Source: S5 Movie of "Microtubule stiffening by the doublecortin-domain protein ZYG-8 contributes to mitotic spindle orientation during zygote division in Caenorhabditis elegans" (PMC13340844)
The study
The authors study ZYG-8, the only Doublecortin-family (DCLK1-like) microtubule-binding protein of the nematode C. elegans, in the one-cell embryo. They ask what it does to microtubules and to the mitotic spindle during the first division.

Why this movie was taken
It is the first of two example movies of live zyg-8(or484ts) embryos, a temperature-sensitive mutant with a change in the first doublecortin domain, reported earlier to stop the protein binding microtubules. Worms were moved to the restrictive temperature (25 °C) as L4 larvae for 15 h before their embryos were dissected. An untreated embryo at the same temperature is shown in another movie, not here.
What is shown: one embryo, one panel, one channel in greyscale. Microtubules are labelled with GFP::TBB-2 (tubulin), so brighter means more tubulin. Super-resolved confocal imaging of a single plane, the spindle plane; material outside that plane is not seen. One frame about every 1.96 s, 106 frames, playback 10 times accelerated. Stated pixel size 0.115 µm; no scale bar or clock visible in the two frames seen. Stills from this movie were used for a figure covering anaphase.

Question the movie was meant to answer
What do the astral microtubules (those radiating from the spindle poles) look like in this mutant, and how do the spindle and its poles behave over time?

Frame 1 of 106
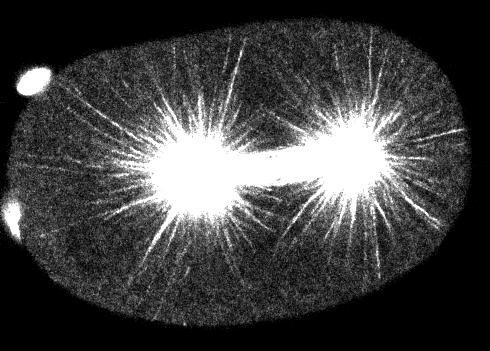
This is the first division of a C. elegans embryo. Two centrosomes nucleate both the spindle and the astral microtubules that radiate toward the cortex. In normal embryos, cortical dynein pulls on astral plus ends, more strongly at the posterior, which elongates, rocks and displaces the spindle so that division is unequal. Cortical pushing and microtubule stiffness also affect how the spindle is centred and held. ZYG-8 binds microtubules; the or484ts change was reported to abolish that binding, so the movie asks what asters and poles do when it is impaired.

Here the spindle is already bipolar and fully assembled, so the mutant has built two working asters. A continuous bridge of tubulin joins the two poles, which are well separated, suggesting anaphase is beginning or under way; chromosomes are unlabelled and display saturation hides the spindle's interior. The tubulin-rich bodies at one end are probably polar bodies, marking the anterior. If so, the spindle is already shifted posteriorly, and the posterior aster looks smaller. Astral microtubules extend in all directions, some reaching close to the cortex. Many are nearly straight and a few gently bent, but short segments may simply leave the imaging plane. Without the control, this frame alone cannot show a defect.

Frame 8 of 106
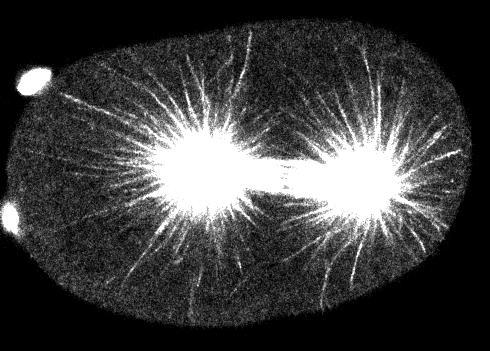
The posterior half of the spindle is now rocking. After holding almost still for about 6 s, the posterior pole sweeps sideways off the embryo's long axis by about 4% of the embryo's length and moves slightly further posteriorly, while the anterior pole shifts far less. The spindle therefore turns by roughly 8°, out of near-alignment with the long axis. Pole separation grows only slightly. In normal embryos, such swings come from unequal pulling by cortical dynein on the two sides of the posterior aster; the movement here suggests that force generation persists in this mutant, and strengthens the reading of anaphase.

Small gaps of weaker tubulin signal open across the middle of the spindle, probably as fibre density falls there, though unlabelled chromosomes could also exclude tubulin.

Both asters still send microtubules near the cortex. Several are visibly curved or kinked, including some on the side the posterior pole is approaching, where compression could bend them. Weaker microtubule stiffness without ZYG-8 binding is a possible contributor, but astral microtubules also buckle during normal anaphase oscillations (PMC5071606), so this embryo alone cannot settle it.

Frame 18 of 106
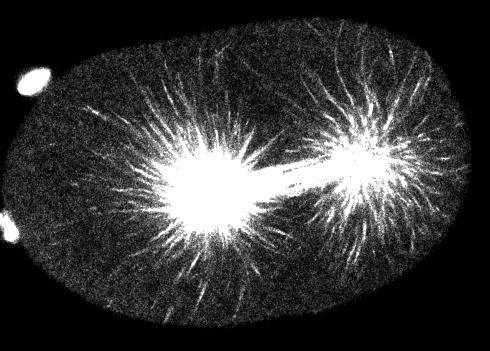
The spindle has completed one swing and started the opposite one, so it is oscillating rather than drifting to one side. The posterior pole first continues in its earlier direction, pauses, then sweeps back to about the embryo's long axis within about 10 s. This time the anterior pole moves clearly in the opposite direction, so the spindle rocks much like a rigid rod. In normal embryos, such reversals reflect alternating dominance of cortical dynein on the two sides, with astral microtubules providing restoring force; this mutant evidently retains that machinery.

The pole-to-pole distance in the plane hardly changes. Partway through the return swing, the dense core of the posterior aster breaks up into separate fibres while the anterior one stays solid. This happens within seconds, so the pole is probably tilting out of the plane, which would also hide elongation; early centrosome disassembly is possible.

Mid-spindle gaps now lengthen between fibre bundles. Several posterior astral microtubules curve or kink near the approached cortex, consistent with compression.

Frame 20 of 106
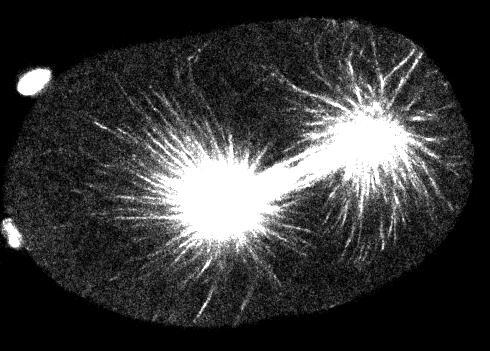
The spindle is in the fast part of its return swing. In about 4 s the posterior pole travels roughly a twentieth of the embryo's length toward the lateral cortex, while the anterior pole moves the opposite way, steepening the tilt. This fits cortical pulling temporarily winning on the approached side, although forces are not measured here. Pole separation increases only slightly.

The posterior aster's core is dense again, which argues against the early centrosome disassembly considered earlier. A pole moving out of the imaging plane and back better explains such quick recovery.

Ahead of the posterior pole, microtubules span the shrinking gap to the cortex. Some stay nearly straight, while others curve; one appears sharply angled, though two overlapping microtubules could look the same. The bends fit compression, but not every microtubule facing the cortex buckles. A long microtubule from the anterior aster is also curved and kinked toward its far end, so bending is not confined to the side being approached. Reduced stiffness in this mutant remains possible, not shown.

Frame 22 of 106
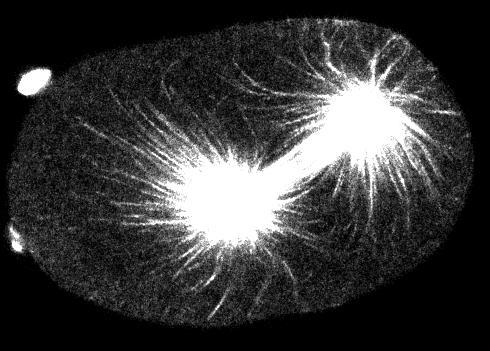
The spindle is still in its fast swing. In another 4 s the posterior pole moves about 4% of the embryo's length toward the lateral cortex, while the anterior pole moves by only 1–2%, mainly posteriorly and slightly in the opposite lateral direction. The spindle tilts about 9° further with little change in pole separation, so this is mainly rotation, not elongation.

The shrinking gap now deforms microtubules ahead of the posterior pole. Two that had largely straight outer stretches reaching the cortex now curve at their ends, appearing to form an arch beneath it, and a neighbour becomes zigzagged. The angled microtubule keeps its bend as the pole advances, making simple overlap less likely. Plus ends that stay or grow at the cortex while the pole closes in would buckle this way, if they do not shorten fast enough.

A microtubule reaching back toward the anterior also bows strongly, probably because its far end lags in viscous cytoplasm or is held. Both fit flexible microtubules, but the ZYG-8 contribution needs the control.

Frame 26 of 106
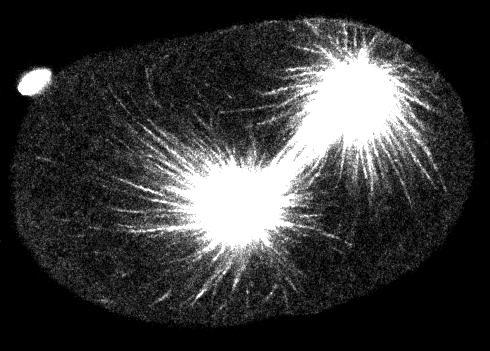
The posterior pole is nearing the lateral cortex, and its swing is slowing. It covers about a twentieth of the embryo's length in 8 s, roughly half the earlier speed, but has not reversed. The spindle tilts about 10° further, to roughly 35° from the long axis, with little gain in pole separation, so rotation still dominates. Compressed astral microtubules, fewer engaged dynein motors, or pulling from the opposite side could each slow it.

The buckled microtubules ahead of the pole do not last. The arch is gone within about 4 s, and the kinked neighbour persists slightly longer; short, straighter microtubules now span the narrowed gap. Probably the long ones depolymerised and were replaced, though some may have left the imaging plane. On the trailing side, long microtubules are mostly straight or gently curved, which suggests that strong bending here depends on compression or drag rather than being uniform. The curved far segment near the anterior aster keeps its bend while shifting anteriorly, perhaps carried by cytoplasmic flow.

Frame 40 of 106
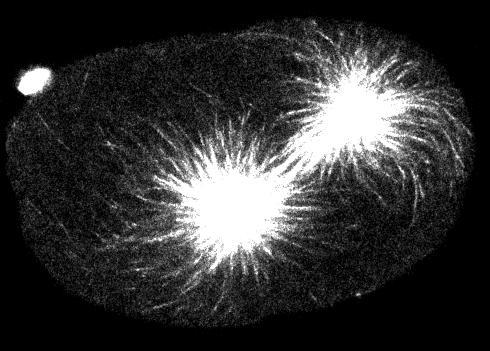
The spindle stalls at its extreme tilt, then starts a slow return. The posterior pole holds beside the lateral cortex for about 14 s, then drifts back toward the long axis, covering about a twentieth of the embryo's length or less in the remaining 13 s, far slower than the outward swing. The anterior pole barely moves, so pulling forces are probably near balance or weakening.

During the stall, long microtubules on the posterior aster's trailing side, mostly straight before, bend together into arcs that follow the posterior cortex. This revises my earlier suggestion that strong bending depends on compression by an approaching pole or drag. Growth against the curved cortex, with plus ends sliding along it, or cytoplasmic flow could bend them all in one direction; low stiffness without ZYG-8 binding would make this easier.

The posterior core and spindle bridge gradually loosen into separate fibres without the poles separating further. Out-of-plane tilt could again explain this, but late-anaphase disassembly is possible.

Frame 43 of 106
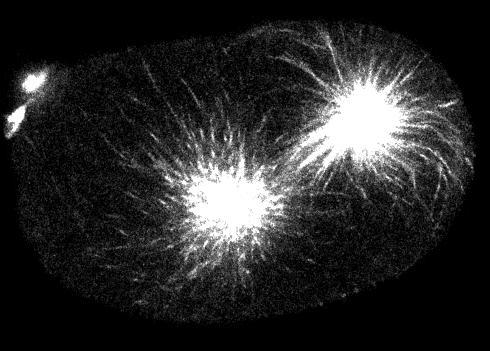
The spindle continues its slow return. Over about 6 s the posterior pole drifts slightly posteriorly and toward the long axis, and the anterior pole shifts a little the opposite way. The tilt falls by several degrees, with at most a small gain in pole separation.

In the last 2 s, the anterior core abruptly frays into fibres and the bridge fades, while the posterior core stays dense. The neighbouring polar bodies change too: one dims as a second comes into view. Because these lie outside the spindle, the optical plane has probably shifted within the embryo, so this is not good evidence of anterior centrosome disassembly. The loosening I noted earlier deserves the same caution, though late-anaphase breakdown of the central fibres remains possible.

The posterior aster's arcs persist along the posterior cortex, some now sharply bent. Other long microtubules, directed anteriorly and toward the lateral cortex, range from nearly straight to curved. Bending therefore outlasts the fast swing, consistent with growth against the cortex or flow; reduced stiffness remains unproven.

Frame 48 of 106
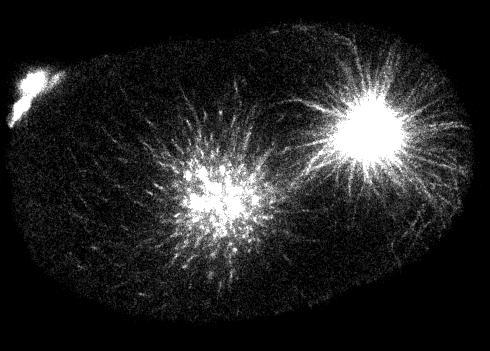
The spindle keeps easing back toward the long axis. Over about 10 s the posterior pole drifts inward by only a few hundredths of the embryo's length and the anterior pole shifts slightly anteriorly; the tilt falls by roughly 7° with little gain in pole separation. Lateral pulling is therefore probably nearly balanced.

The flank the posterior pole is leaving becomes shallowly dented between the levels of the two poles, to a depth of about 1.4 µm. This may be the first sign of furrowing, although the changing plane could sharpen it.

The anterior core progressively breaks into dots and short streaks, as expected if the plane slices a radial aster away from its centre. The posterior core stays compact, whereas in normal embryos the posterior centrosome flattens and disperses faster (PMC5829501), so tilt or a plane shift remains likelier than disassembly. The thinning bridge is equally ambiguous.

The long arcs along the posterior cortex mostly give way to straighter microtubules, so that bending was transient. Elsewhere, a microtubule directed anteriorly keeps its hook for about 8 s, and another appears to turn sharply at the lateral cortex and run along it, supporting growth along the cortex even while the pole retreats.

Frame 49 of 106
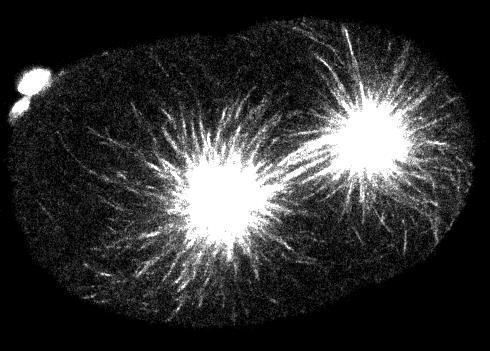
The anterior centrosome and its aster are intact. Within 2 s the scattered dots merge back into a dense core with long radial microtubules, far too fast and complete for a centrosome to reassemble. The polar bodies sharpen and separate in the same step, so the optical plane was most likely reset through the spindle. The anterior fraying since about frame 43 was therefore a plane effect, and the suggestion that the central fibres were breaking down loses most of its support.

The bridge is again made of several stout, slightly bowed bundles separated by gaps, so the poles remain linked. The tilt is a few degrees lower, but the new plane contributes to that.

Anterior microtubules mostly run straight or in long, gentle curves. A posterior one still bends sharply near the cortex, while those facing the nearby lateral cortex look straight. The hooked and cortex-turning microtubules cannot be followed across the plane change.

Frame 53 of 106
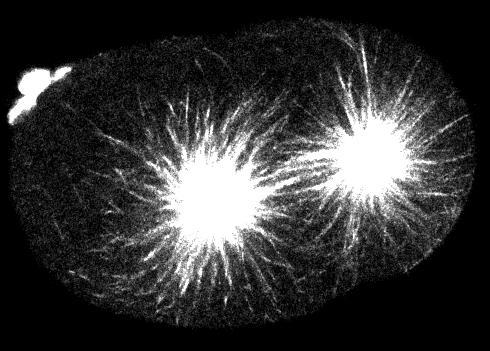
The spindle continues returning to the long axis, and the posterior pole does most of the moving. Over about 8 s it comes steadily away from the lateral cortex by roughly 4% of the embryo's length, while the anterior pole shifts slightly anteriorly. The tilt falls by about 7° with at most a few percent gain in pole separation, so any elongation is small.

As the gap behind the posterior pole widens, the microtubules facing that cortex stay long and mostly straight. They probably grow or are held as the pole leaves, though pulling cannot be inferred. One appears to meet a filament running along the cortex at a sharp angle, either a bent microtubule or a crossing. Toward the posterior cortex, sharply bent microtubules largely give way to straighter radial ones, so bending is again transient.

The spindle's bundles stay linked between the poles. Both flanks are now dented: the shallow indentation on the flank the posterior pole is leaving persists at over 1 µm, and a second one, faint before, deepens to a similar depth on the flank it is heading toward. Together they are probably the two sides of an early furrow.

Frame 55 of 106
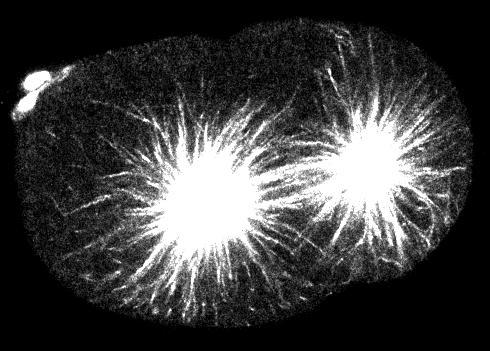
The embryo is now starting cytokinesis. Both flanks stay indented, and the indentation on the flank the posterior pole is leaving sharpens into a clear notch. A line joining the two crosses the bundles between the poles, as expected if spindle and asters position the furrow. It marks out a larger anterior portion, so this mutant still sets up an unequal division. The line is more oblique than the spindle's present tilt suggests: a spindle perpendicular to it would be tilted about 15° more, close to its tilt some 18 s earlier, so the site may have been specified then.

The posterior pole moves about 2% of the embryo's length toward the opposite flank, without clear elongation. Near the cortex it is leaving, a posterior microtubule first curves smoothly into the filament running along it, favouring a bent microtubule over the crossing considered earlier; kinked segments then replace it. On the other side of the posterior aster, several microtubules now form arcs and hooks near the cortex. The polar bodies sharpen in the same 2 s, so a plane shift probably exposed some of these bends and sharpened the notch.

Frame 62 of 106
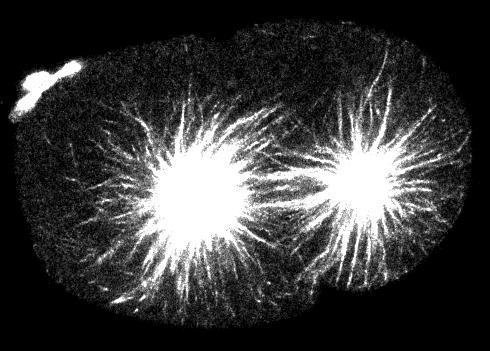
The furrow on the flank the posterior pole is now approaching is ingressing: over about 14 s its shallow notch becomes a sharp cleft, while the opposite dip barely deepens. In normal embryos too, the ring often closes unevenly. The cleft also shifts slightly anteriorly, so the furrow line becomes less oblique while still crossing near the spindle's midpoint. This may reflect the furrow adjusting to the realigning spindle.

The spindle is almost parallel to the long axis, because the posterior pole keeps moving away from its former lateral cortex. The anterior pole moves slightly anteriorly, yet pole separation hardly changes.

The posterior aster's hooks and arcs near the cleft give way within seconds to long, straight microtubules reaching the cortex, even as the pole approaches. Turnover, slower movement or tension could explain this; slight plane drift may contribute early on. Approach alone therefore does not always buckle these mutant microtubules. On the widening side, one long microtubule remains gently wavy. Several stout bundles still link the poles.

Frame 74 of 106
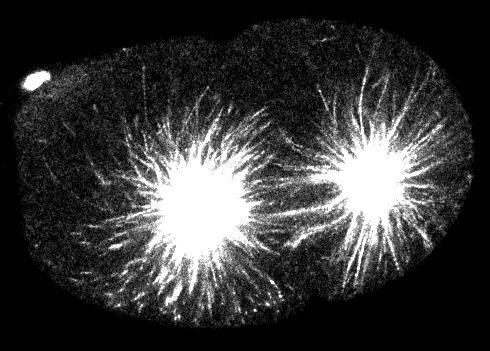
The spindle's return swing has ended, and the poles now separate along it. Over about 24 s the posterior pole moves posteriorly by about 2% of the embryo's length instead of further across the long axis, and the anterior pole shifts toward the flank that carried the sharp cleft. Pole separation gains roughly 5–8%, the clearest elongation so far, while the tilt rises again by a few degrees. Little sideways motion suggests that lateral pulling is weak or nearly balanced; pulling along the spindle or midzone sliding could each drive the elongation.

The cleft looks blunter, while the opposite dip persists. Two polar bodies fade late in the same interval, so the plane has probably drifted, and this is not good evidence of furrow regression.

One bridge bundle thins while its neighbour stays stout. Posterior microtubules on the cleft side gather into a curved bundle with a bent tip; an ingressing furrow might sweep them together. Posterior microtubules facing both flanks stay long and mostly straight, but a sharply hooked one lies beyond the anterior aster. Bending thus remains local. Isolated streaks around that aster are probably obliquely cut microtubules, not proof of severing.

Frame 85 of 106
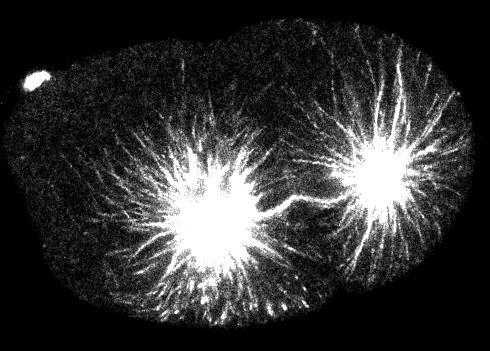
The bridge between the poles has collapsed to one prominent bundle, and that bundle now buckles. Its neighbours fade within about 10 s; over the last 8 s the survivor goes from nearly straight to sharply bowed, its bow growing from about 0.4 to 1.1 µm. The anterior pole meanwhile drifts by about 4% of the embryo's length over the whole interval, posteriorly and toward the cleft flank, and late in it the pole separation falls by 2–3%. The bundle is therefore probably compressed between approaching poles rather than stretched. The bow points away from the cleft, so ingression or cytoplasmic flow may also push it; continued growth or sliding within the bundle is another possibility.

The cleft moves posteriorly while the opposite dip broadens and shifts anteriorly, making the furrow line more oblique as the spindle tilt rises by about 6°. The blunting seen earlier was therefore not lasting regression.

The posterior aster's bent cleft-side bundle leaves a short, isolated piece that vanishes; breakage or loss from the plane could explain this. Its microtubules toward the other flank lengthen and become wavy, showing bending without rapid spindle swinging. Weaker patches open in the anterior core, perhaps early centrosome dispersal, although tilt remains possible.

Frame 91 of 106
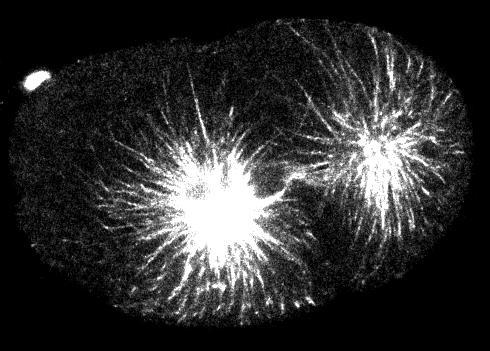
The posterior centrosome appears to be opening out, while the anterior one stays compact. Over about 12 s, and mostly in the last 4 s, the posterior core turns from a solid mass into an elongated, fibrous one spread roughly across the spindle axis. In normal embryos the posterior centrosome deforms mainly along the embryo's short axis as it disassembles (PMC5829501), so this could be the same process. However, earlier frayed cores recovered, and the cleft blurs in this same interval, so tilt or a plane shift remains possible even though the polar body hardly changes.

The kink in the surviving bridge bundle deepens further, its bow reaching nearly 2 µm within about 8 s, but its posterior half then fades and splays into thin fibres while its anterior half stays stout. It could be disassembling there or leaving the plane with the pole. Both poles shift slightly toward the flank opposite the cleft, with no clear elongation.

A wavy posterior microtubule facing that flank straightens within 2–4 s, then later breaks into segments in view, so its bend was transient, not fixed.

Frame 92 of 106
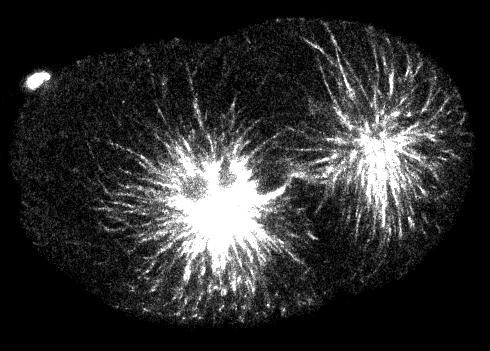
Neither pole moves measurably in these 2 s, so lateral pulling still looks weak or balanced. The main change is in the anterior aster, where the two weaker patches become larger and more clearly outlined beside a core that stays dense. Their rounded shape suggests something excluding tubulin, such as membrane or a reforming nucleus, as well as the early centrosome dispersal I proposed before. They lie toward the flank opposite the cleft rather than facing the bridge, which makes a nucleus less obvious, and a small plane shift could have exposed them.

The surviving bridge bundle keeps its kink and stout anterior half, so it has not recoiled, and its posterior half remains splayed. The posterior core is still elongated but no more dispersed, giving no new support for progressive flattening. Among posterior microtubules facing the flank opposite the cleft, one now appears elbowed near the cortex where straighter ones lay before; bending therefore appears without visible pole movement, though a different microtubule may have entered the plane.

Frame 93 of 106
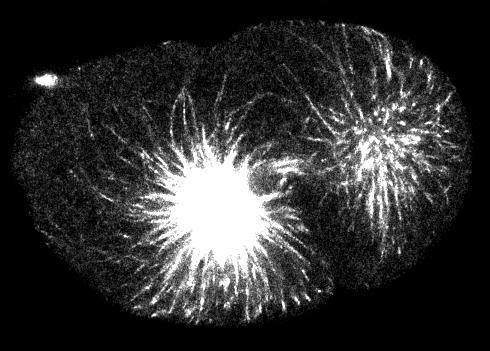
The optical plane has most likely jumped within the embryo, so most of this 2 s change is a new view of the same spindle. The anterior core becomes solid and loses its weaker patches while the posterior core breaks into dots and short streaks, and the polar body changes shape in the same step. The patches therefore no longer support the early anterior centrosome dispersal I proposed, though tubulin-excluding structures could lie outside this plane. The posterior scatter likewise cannot be read as flattening.

The kinked bridge bundle gives way to short curved pieces, probably cut by the new plane, so rupture cannot be inferred. They partly surround a rounded area on the bridge-facing side of the anterior core. It holds less tubulin than the fibres around it but about three times more than the open cytoplasm, so it may be a gap between fibres under out-of-focus haze; a reforming nucleus there is only a guess.

Both furrow indentations look clearer. Anterior microtubules facing the cleft-side cortex are long and mostly straight; one between the asters arcs strongly, and a posterior bundle bends beside the opposite cortex. Straight and bent microtubules still coexist.

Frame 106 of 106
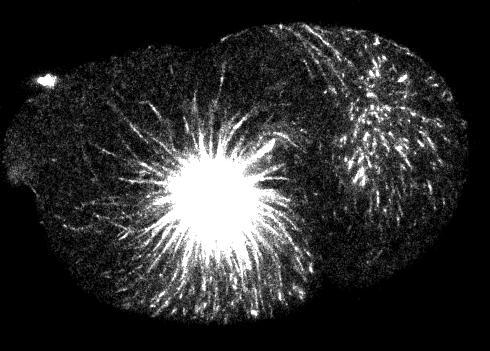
The embryo is still in cytokinesis when the movie ends. The cleft moves slightly inward and anteriorly, while the opposite dip stays shallow. From about frame 97 the anterior end pushes out a small bulge, followed by a dent beside it. It contains hazy tubulin but no clear microtubules, as expected of a bleb filled by cytoplasm under cortical contraction.

The kinked bridge bundle is back within 4 s, so its fragments at frame 93 were a plane effect, not rupture. Its posterior limb then fades over about 20 s, leaving an anterior stump and no visible link between the poles, probably through bridge disassembly or loss from the plane.

The posterior aster remains scattered and becomes sparser, consistent with an out-of-plane pole, centrosome dispersal or both. Its microtubules toward the flank opposite the cleft become long and gently curved, some apparently running along the cortex. A hooked one between the asters lasts only seconds. Bending is thus recurrent but transient; attributing it to ZYG-8 loss needs the control.

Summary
Two centrosomes organise the bipolar spindle and the asters that reach toward the cortex. In normal embryos, cortical dynein pulls these asters, more strongly at the posterior, so the spindle rocks and division is unequal.

This mutant retains rocking, with one very large swing. The posterior pole moves one way until about 24 s, reverses, and sweeps toward the opposite flank, fastest at about 33–41 s, covering nearly 30% of the embryo's width. It tilts the spindle about 35° from the long axis by 49 s, stalls for about 14 s, and returns slowly until about 120 s. Astral microtubules buckle ahead of the pole, but also bend during the stall and after the swing.

One flank is dented by about 90 s and both by 106 s, marking out a larger anterior portion. The poles separate mainly at about 125–145 s, ending about 15% farther apart than at the start. The bridge thins to one bundle that buckles by 165 s. By 206 s no link is visible and cytokinesis is incomplete. Several plane shifts (around 82–94 s and 180 s) mimic centrosome breakdown.

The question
The movie answers partly. Astral microtubules form, and many reach the cortex. Straight ones coexist with arcs, hooks, zigzags and sharp kinks. Bends recur but usually last seconds (frames 18–26, 40–55, 85–92). They appear during both fast and slow pole movement, consistent with reduced stiffness but not measuring it.

The poles oscillate, with one large swing (frames 13–33, fastest 18–22), a stall (28–35) and slow return (35–62). In the companion movies, the largest posterior swing spans about 9% of embryo width in the untreated control and 17% in the control RNAi embryo, against 29% here and 34% in the second mutant. Pole separation peaks at 42–44% of embryo length in those controls, 37% here and 40% in the second mutant. By eye, control microtubules look straighter, though normal ones also buckle in anaphase (PMC5071606). With one or two embryos per condition, exaggerated swings and shorter spindles are likely but not established. Later centrosome changes are unreliable because the plane shifts.

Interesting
1. The last bridge bundle buckles (frames 81–89) as the anterior pole drifts toward the cleft flank and pole separation falls 2–3%. It may be compressed by approaching poles or the cleft, or be growing. The buckling is clear; the cause is uncertain. Cutting the bundle with a laser, or blocking furrowing with NMY-2 depletion, while following pole distance would separate these.

2. The furrow line is oblique, and one flank ingresses more than the other (frames 55–106). At frame 55 the line fits the spindle's tilt near frame 46, about 15° steeper than at frame 55, so furrow position may retain the earlier tilt. Confidence is moderate, since one plane cannot show the whole ring. Volumetric imaging of labelled NMY-2 with the spindle, across embryos with different tilts, would test it.

3. Posterior microtubules bend together along the posterior cortex while the spindle is stalled (frames 26–40), then largely straighten by frame 48. Plus ends may slide along the cortex, or flow may sweep them. The arcs are clear, but plane changes complicate their loss. Tracking EBP-2 plus ends and yolk granules together would distinguish growth from flow.

